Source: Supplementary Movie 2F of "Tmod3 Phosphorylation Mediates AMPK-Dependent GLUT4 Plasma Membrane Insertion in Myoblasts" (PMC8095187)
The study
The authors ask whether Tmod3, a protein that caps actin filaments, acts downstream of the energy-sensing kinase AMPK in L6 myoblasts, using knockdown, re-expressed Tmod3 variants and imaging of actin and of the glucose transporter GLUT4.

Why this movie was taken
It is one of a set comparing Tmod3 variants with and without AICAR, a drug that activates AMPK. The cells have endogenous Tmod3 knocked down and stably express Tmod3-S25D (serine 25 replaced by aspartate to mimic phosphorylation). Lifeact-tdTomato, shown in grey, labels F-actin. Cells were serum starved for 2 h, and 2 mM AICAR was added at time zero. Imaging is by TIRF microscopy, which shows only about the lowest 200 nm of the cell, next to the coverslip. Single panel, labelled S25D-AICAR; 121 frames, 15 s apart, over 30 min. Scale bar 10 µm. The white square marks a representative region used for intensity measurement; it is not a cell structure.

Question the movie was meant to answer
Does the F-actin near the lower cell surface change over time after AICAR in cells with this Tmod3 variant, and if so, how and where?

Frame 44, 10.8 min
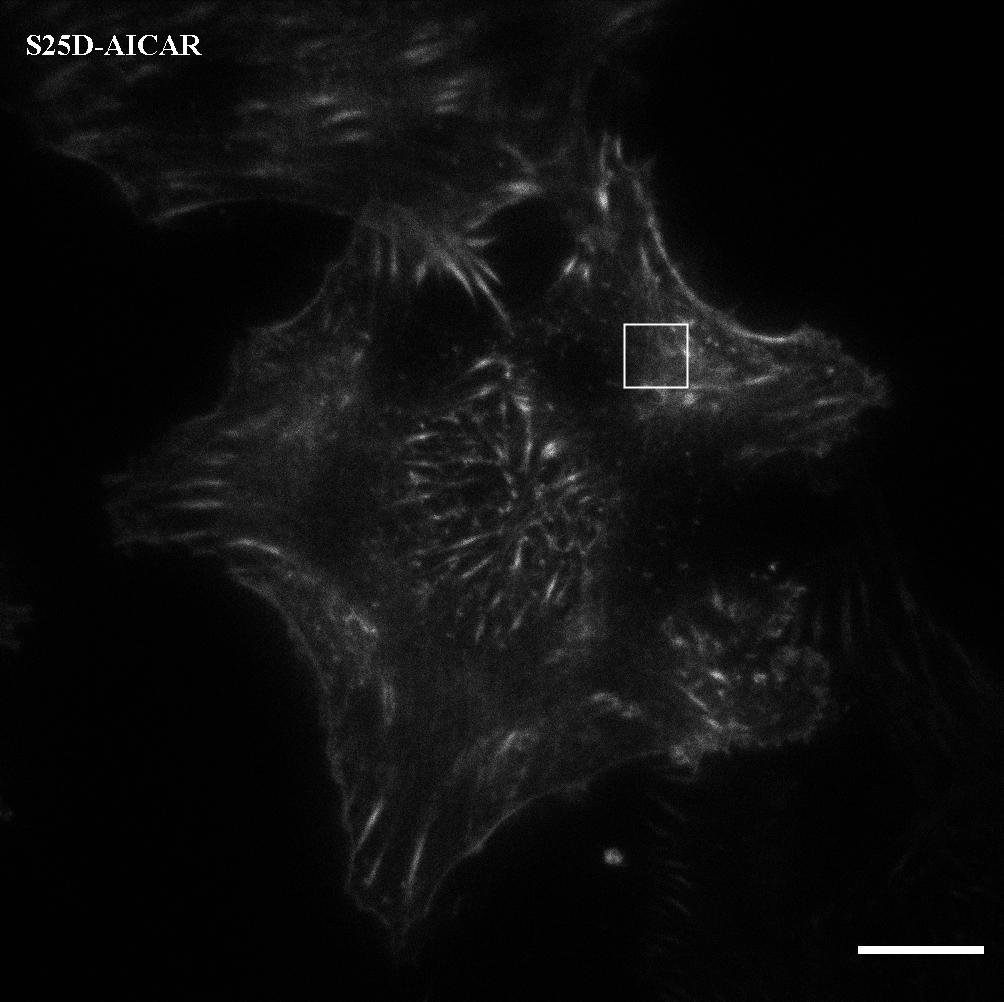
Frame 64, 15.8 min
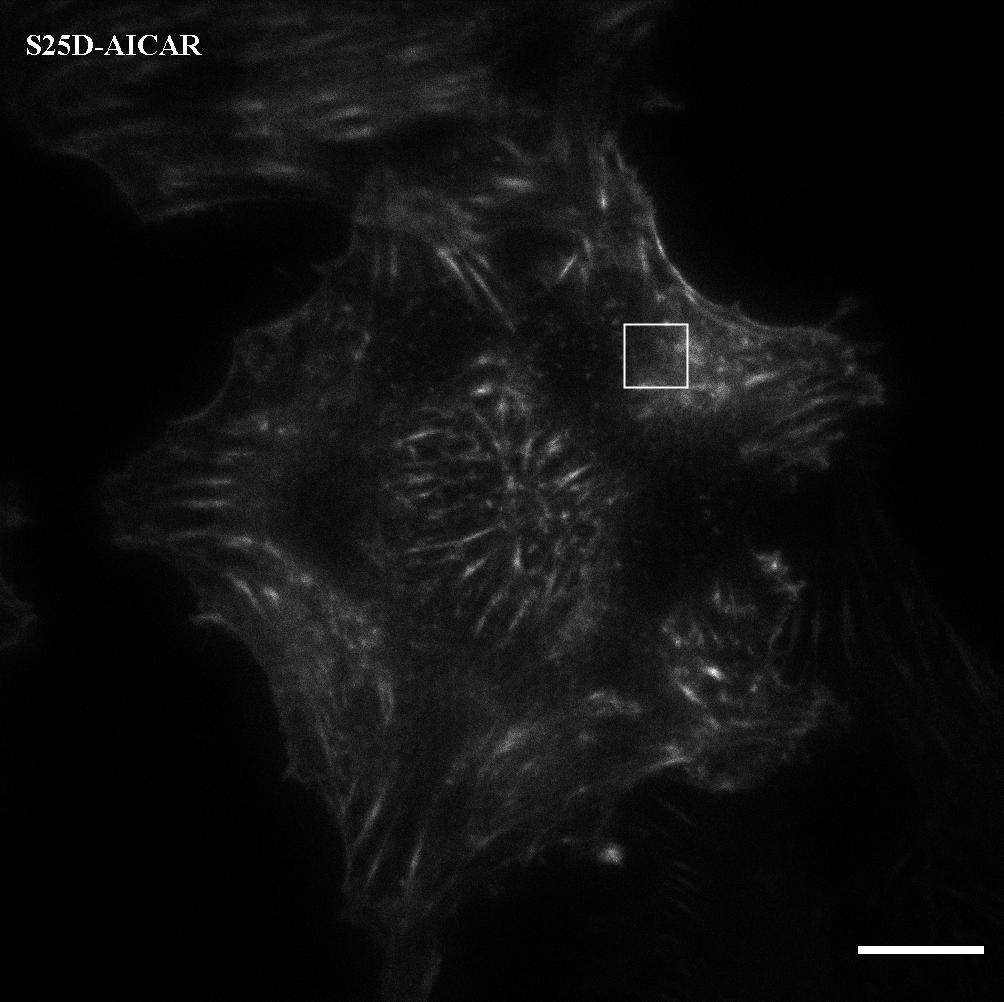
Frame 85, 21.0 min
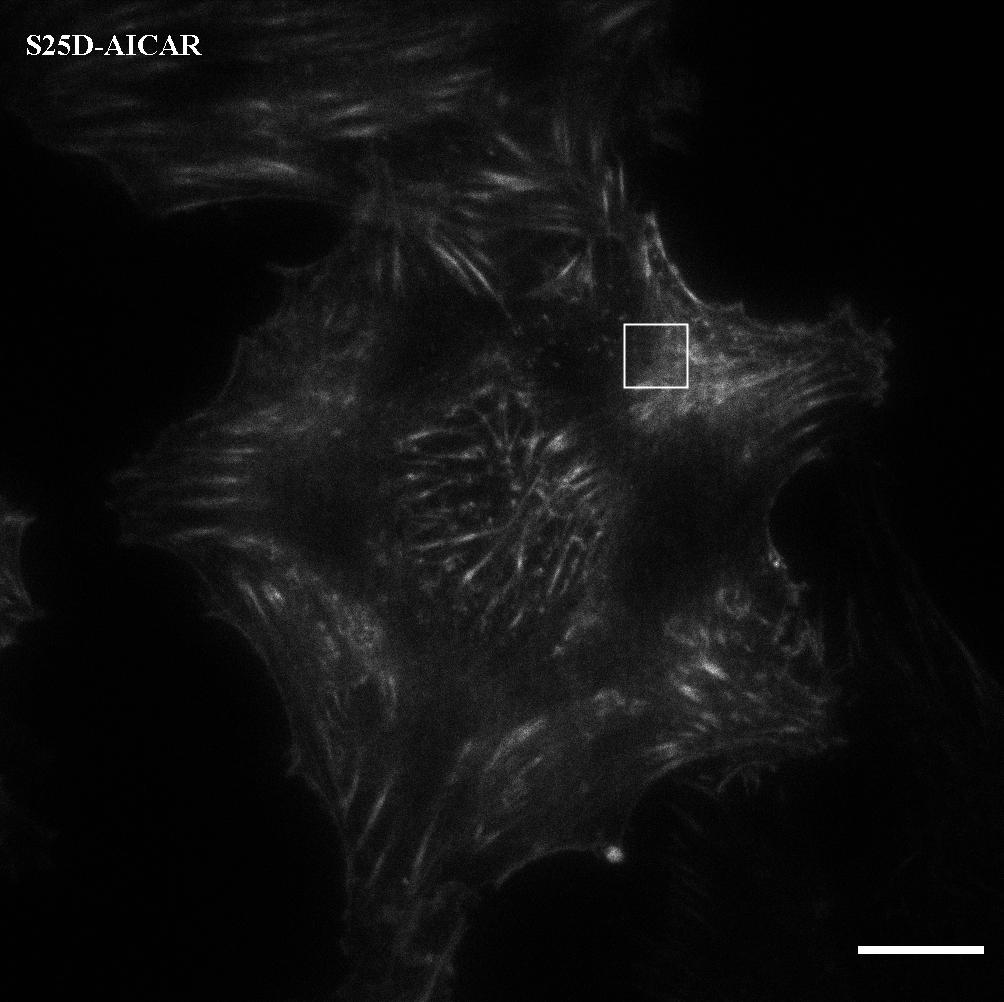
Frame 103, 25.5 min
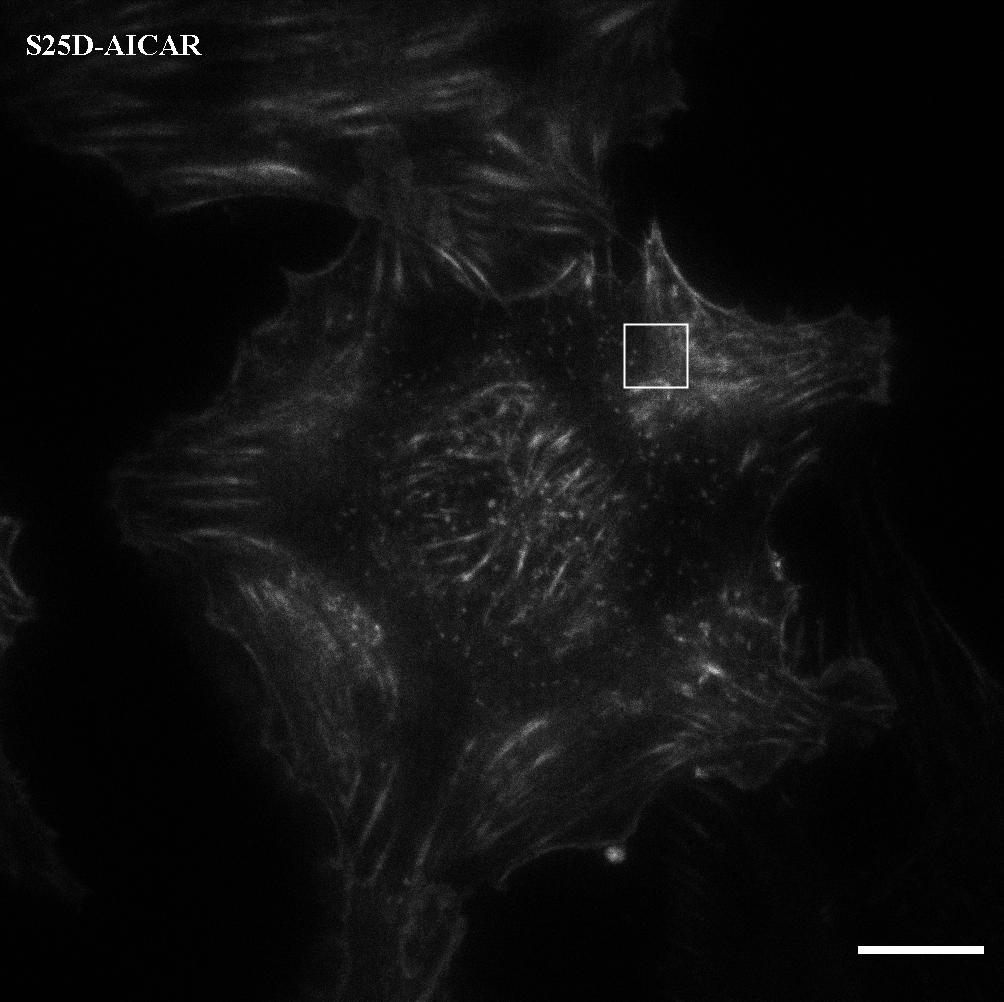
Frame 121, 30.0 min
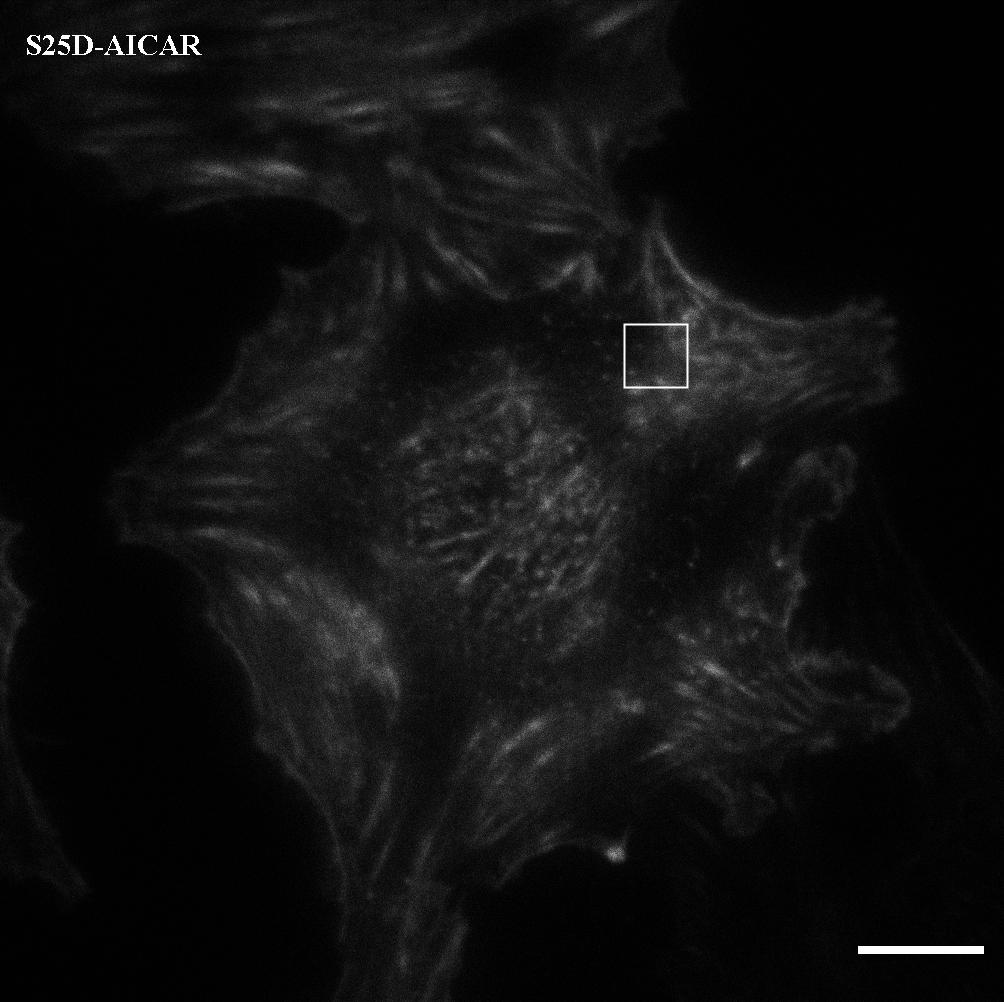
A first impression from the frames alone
Burst of short-lived actin puncta late in the AICAR treatment. Seen: discrete actin spots multiply over a wide area from about 24 to 25.5 min, both around the rosette and between its bundles. Most move or vanish within about 30 s, and they are fewer by 29 min. Established: brief actin patches accompany endocytic pits and some moving vesicles. Inference: the near-simultaneous onset suggests a cell-wide switch in membrane traffic or branched nucleation, possibly related to GLUT4 handling. A membrane or focus shift that exposes existing spots is the main alternative, and focus is soft at 27.2 min and at the end.

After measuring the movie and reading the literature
Actin dots recur across the muscle-cell underside
The crowd of tiny actin dots late in the movie is real, but in this one cell it is the third such episode, so it is not a one-off late response to the drug; what causes the episodes is untested.

In this S25D myoblast, small bright dots fill the basal surface around and inside the actin rosette from about 24 min. They are visible by eye, and counts right of the rosette rise from a floor of about 13 per frame to about 29.

Two parts of the first description fail. It is not a single late burst: the same zone was fullest at time zero (about 42 per frame), cleared by about 8 min, refilled at about 11-14 min and cleared again, so this is the third of three episodes in one cell. And the decline by 29 min is not measurable, because the low counts fall on defocused frames.

One part survives that I had doubted. The late onset is close to simultaneous: change-point intervals overlap across the right-hand and southern zones, with only the rosette clearly later. That speaks against a wave for this episode. Ordering is resolved in the clearing of the first episode (frames 21, 25, 30, 32 across four sub-zones) and the start of the second (frames 37, 40, 44, 49), but not in a constant direction.

Focus is the main worry, since a dip at frames 93-96 precedes onset. Simple defocus does not explain the dots: equally sharp earlier frames lack them, and equal blur leaves 21-26 detections in rich frames against 8-11 in empty ones. A local change in membrane height remains possible (about 25%). Frames 67-71 are nearly one image, so the clock is unreliable there.

Dots are visible in 4 of 4 AICAR movies, including S25A, which the paper calls non-responsive. A zone that moves and returns was measured in WT-AICAR only among the 5 others; Scr-AICAR, S25A-AICAR and S25D-control keep a stable map, and Scr-control is intermediate. Two basal cells cannot establish drug dependence, and WT, S25A and shTmod3 controls could not be opened.

Seen: recurrence in this cell, and relocation in one WT cell. Untested: cause, mechanism, and any link to AICAR, Tmod3, endocytosis, mitochondria or GLUT4. My best reading (about 55%) is recurring regional actin assembly, wave-like in some episodes. The nearest opened paper, PMC5056443, describes regional actin cycling with a 14-min period on mitochondria in HeLa, COS-7 and keratinocytes. What is left is a possible new cell type for a known kind.

The source paper plots only mean intensity in the figures that show this experiment, Figure 5 and Supplementary Figure 5, and the passages read do not mention puncta or waves.

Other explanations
1. Local membrane approach, TIRF depth or focus change reveals existing puncta (about 25% as main cause of the late event). FOR: focus dip at frames 93-96 just before near-simultaneous onset; unstable sharpness afterwards; diffuse E signal rises to about frame 91 then declines. AGAINST simple defocus: matched sharpness 0.72-0.80 gives 12.8 against 28.9; counts do not follow sharpness within 72-92 (rho 0.06) or 98-121 (rho 0.19, p 0.37), negative in 1-66 (rho -0.67); equal blur leaves 21-26 detections in frames 101-104 against 8.5-10.5 in empty frames 75-91. Episode 1 clearing and episode 2 start are staggered with no sharpness step. A local height change is not excluded.
2. Uncoupled regional endocytic or vesicle patches (about 12%). FOR: short persistence; regional order differs between episodes; stable maps in 4 of 6 movies. AGAINST: coordinated regional clearing and WT relocation.
3. AICAR-timed or GLUT4-linked switch (about 5%). FOR: spot size; near-simultaneous late onset; late rise also in S25A-AICAR. AGAINST: larger episode at time zero; recurrence; GLUT4 not imaged here.
4. Noise or compression (under 3%): spots cohere across frames and are absent by eye in the same zone in frames 72-92.

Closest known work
NEAREST, OPENED: PMC5056443. Lifeact assembles in one region for about 3-5 min, then in an adjacent region, 14.0±0.8 min per cycle, in HeLa, COS-7 and keratinocytes without AICAR. Same: recurring regional transient actin with adjacent progression; similar nominal interval (about 11 min WT, about 13 min here, one interval each). Differs: confocal actin rings on mitochondria, not dots in TIRF; no myoblasts; direction often stochastic.
OPENED IN PASSAGES: PMC11076292, interphase actin wave requiring FMNL1.
ABSTRACT ONLY: PMC5762918 and PMC11378572, travelling cortical actin waves in immune/mast cells; PMC9217951, actin at clathrin sites.
LEFT AS NEW: recurring basal puncta episodes in a TIRF movie of one L6 myoblast with Tmod3-S25D plus AICAR, and zone relocation in one WT-AICAR cell; none found in searches. A new cell type for a known kind, not a new phenomenon.

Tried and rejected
First low-threshold counter: dominated by noise. First all-movie run gave no output, rerun per movie. Whole-field totals in other movies mix noise and fibre flicker and are not used to compare conditions; basal controls also give 40-157 detections per frame, so 'absent in controls' is not claimed. Staggered onset of the late episode: claimed at first, rejected by change-point intervals. Moving zone in Scr-AICAR: seen by eye, not supported by the density-map test. Global defocus: rejected by matched sharpness and blur with an empty-frame floor. Drift: about 1 px in the second half.

